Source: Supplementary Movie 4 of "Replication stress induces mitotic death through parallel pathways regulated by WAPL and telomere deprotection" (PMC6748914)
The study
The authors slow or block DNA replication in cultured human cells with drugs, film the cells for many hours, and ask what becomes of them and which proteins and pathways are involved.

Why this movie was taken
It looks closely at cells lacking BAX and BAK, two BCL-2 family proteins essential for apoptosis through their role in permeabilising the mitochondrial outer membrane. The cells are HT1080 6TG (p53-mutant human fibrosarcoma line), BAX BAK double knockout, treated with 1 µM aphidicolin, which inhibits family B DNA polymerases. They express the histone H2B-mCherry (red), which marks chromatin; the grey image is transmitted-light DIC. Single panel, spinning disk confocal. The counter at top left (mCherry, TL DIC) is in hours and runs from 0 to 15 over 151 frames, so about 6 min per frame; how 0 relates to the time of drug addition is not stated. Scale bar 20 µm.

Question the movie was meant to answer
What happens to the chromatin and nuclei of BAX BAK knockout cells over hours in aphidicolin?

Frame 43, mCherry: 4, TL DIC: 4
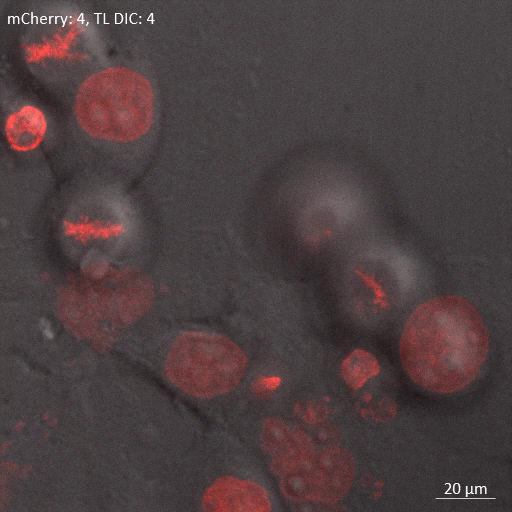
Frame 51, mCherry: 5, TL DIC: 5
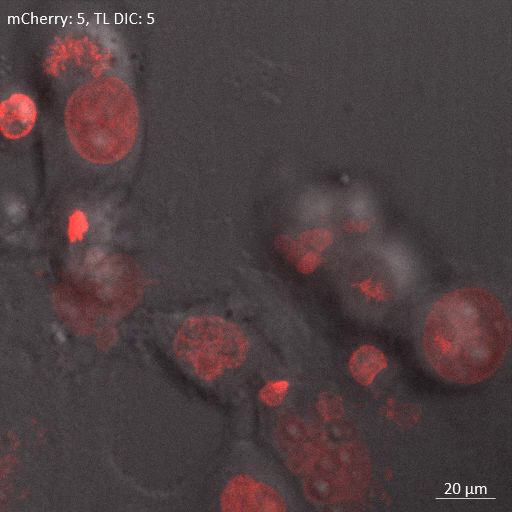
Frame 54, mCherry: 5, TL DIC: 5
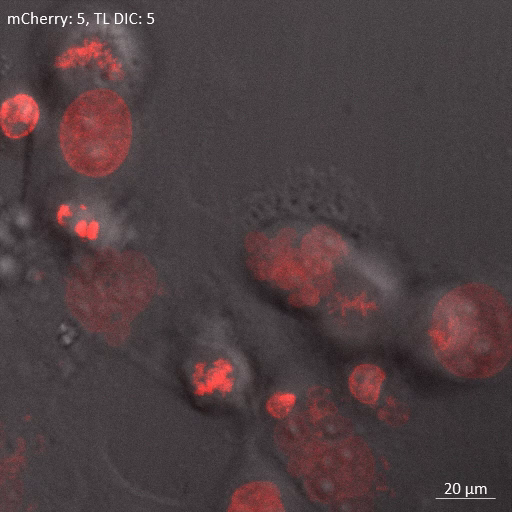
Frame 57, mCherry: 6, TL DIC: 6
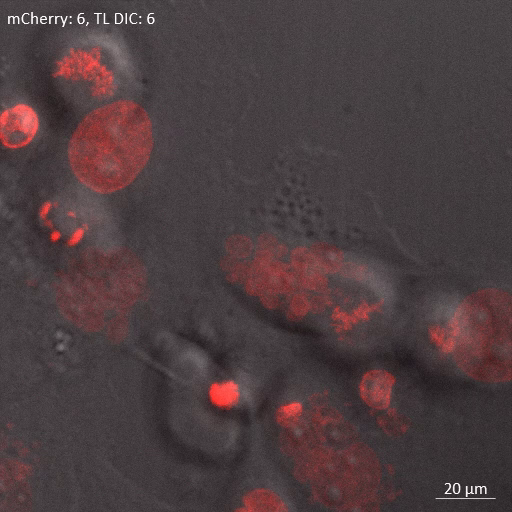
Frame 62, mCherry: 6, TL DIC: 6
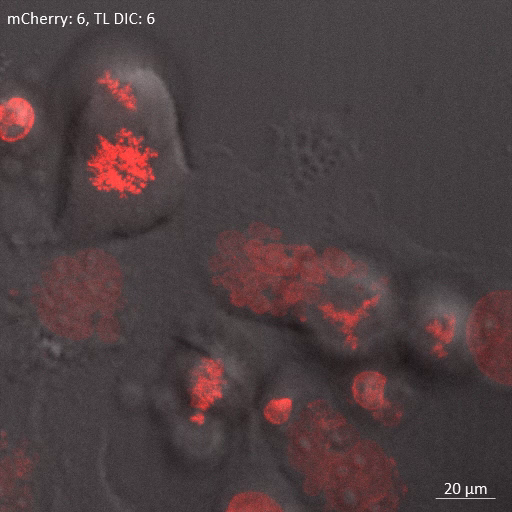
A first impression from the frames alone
Apoptosis-like chromatin collapse and fragmentation in a BAX/BAK double-knockout cell after about 3.5 h in mitosis. Frames: a ragged plate (48) becomes one smooth, very bright clump (51), two pieces (52), then a spreading ring of unequal smooth globules (54-57). The round outline is lost, and the pieces are no longer in view at 61. They never soften, whereas a neighbour exiting at the same time decondenses within tens of minutes. Knowledge: without BAX and BAK the mitochondrial outer membrane should not be permeabilised, so this pattern is unexpected. Inference: there may be a second route to chromatin collapse (BOK, a caspase-8 or caspase-2 input, or a caspase-independent lytic or ionic collapse). The cell could instead be a knockout escapee.

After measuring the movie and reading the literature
A knockout cell dies in mitosis by chromatin collapse
One cell lacking two key apoptosis proteins is held in mitosis for about 3.4 hours and then its chromosomes collapse into a bright lump and break into smooth pieces, which best fits the "Type 2" mitotic death that the paper itself describes and counts in these knockout cells.

The first reader saw correctly, in one cell. Of five mitoses whose outcome can be followed in this film of BAX BAK knockout cells, one collapses and four return to pale nuclei; at least two more are unresolved. Nothing here tests death, caspases, mitochondria or the BAX/BAK status of the cell itself.

The cell breaks down its nucleus between frames 15 and 16, keeps a plate for about 3.4 h, and between 48 and 50 shrinks to one smooth lump: radius of gyration 4.25 to 2.95 um, solidity 0.73 to 0.93. It splits into two or three pieces, then a ring of globules. The outline looks blebbed, though my texture measure did not detect it. The pieces do not disappear in place; they reach the left edge at frame 60, still bright, and are then lost. Ten frames after collapse the brightest chromatin is at 161 against 169; in the in-focus slipping cell it falls from 184 to 119 over ten frames. That supports death over exit, but follow-up is only an hour.

The interpretation holds in part. A fate that survives loss of BAX and BAK is the best reading, but it is not unexpected. The paper separates Type 1 death, with scattered chromosomes, from Type 2, 'collapse or condensation of the genetic material without chromosome dispersion', and finds no significant effect of the knockout on Type 2. In movie 3 the labelled Type 2 cell compacts directly (Rg 4.80 to 3.40 um), while the Type 1 cell spreads first (to 5.12 um). The knockout cell begins like Type 2.

The aftermath fits less well. Chromatin in movie 3's Type 2 cell enlarges and then fades, and Fig. 3d's stays essentially one lump; here it stays bright and breaks up. A similar ring of globules forms in an unlabelled parental cell that had scattered first. So the ring is neither specific to Type 2 nor to the knockout, and residual Type 1 death, also about 8% in the knockout in Fig. 5d, cannot be dismissed. I hold Type 2 at about 80%.

The paper plots this outcome: Type 2 in the knockout averages about 8% by eye, replicates spread from 0 to 20%. Clones lack both proteins on westerns. The model in Fig. 8 draws a telomere arm that bypasses BAX and BAK but names no executor. Related deaths without BAX/BAK (PMC3373601) or without caspases (PMC3154265) are in print. What is left is one illustration of a published class; cause and executor are untested.

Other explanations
(1) Abnormal exit or slippage into small nuclei, about 8%. For: 4 of 5 followed cells exit, and this one is lost after about 1 h. Against: brightest signal 161 after 10 frames, versus 119 after 10 in the in-focus slipping control; lumps are smooth, and the outline is blebbed by eye. 
(2) Knockout escapee dying by ordinary apoptosis, about 5%. Against: clonal lines lack BAX and BAK bands, including the H2B-mCherry clones. For: a single escapee is not excluded by a western, and the ring of pieces also occurs in BAX/BAK-containing cells. 
(3) Type 1 death with scattering missed in one plane, about 6%. For: the ring resembles the scattered parental cell, and the paper's Fig. 5d puts residual Type 1 in the knockout at about 8%, the same as Type 2. Against: coherent plate at every frame viewed 43-49. 
(4) Focus or display artefact, about 1%: the sequence survives saturation-free shape measures.

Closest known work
PMC6748914 (source, opened): nearest; same line, drug and marker, and the same event class counted in knockout cells. Left as new: only that this individual cell, in this movie, fragments; no new class. 
PMC3373601 (opened): BAX/BAK-null MEFs under ER stress with serum withdrawal show caspase-9-dependent death with chromatin condensation and fragmentation. Same: apoptosis-like chromatin without BAX/BAK. Differs: mouse cells, ER stress, not a mitotic-arrest study. 
PMC3154265 (opened): caspase-independent mitotic death in p53-defective U2OS after AAV. Differs: no chromatin condensation or fragmentation. 
PMC4882748 (opened): mitotic arrest in U2OS activates caspase-9/3/7 and CAD, causing TRF2 loss and telomere damage in non-apoptotic cells under Bcl-2-family control. Same: arrest and telomeres. Differs: nocodazole, no knockout death.

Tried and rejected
DIC texture metric: positive in movie 3, negative here; not used. Total red through 55-59: confounded by focus. The two right-hand slipping cells as softening controls: too dim and out of focus (no area above 110 in one, under 2 um2 in the other), so only the top-left cell is used. Search for a second case: the cell entering at 51 clumps at 57, is ragged again at 58-63, compact at 68, then lost; not counted. Bright clumps at 39 and 107-108 have no visible origin.

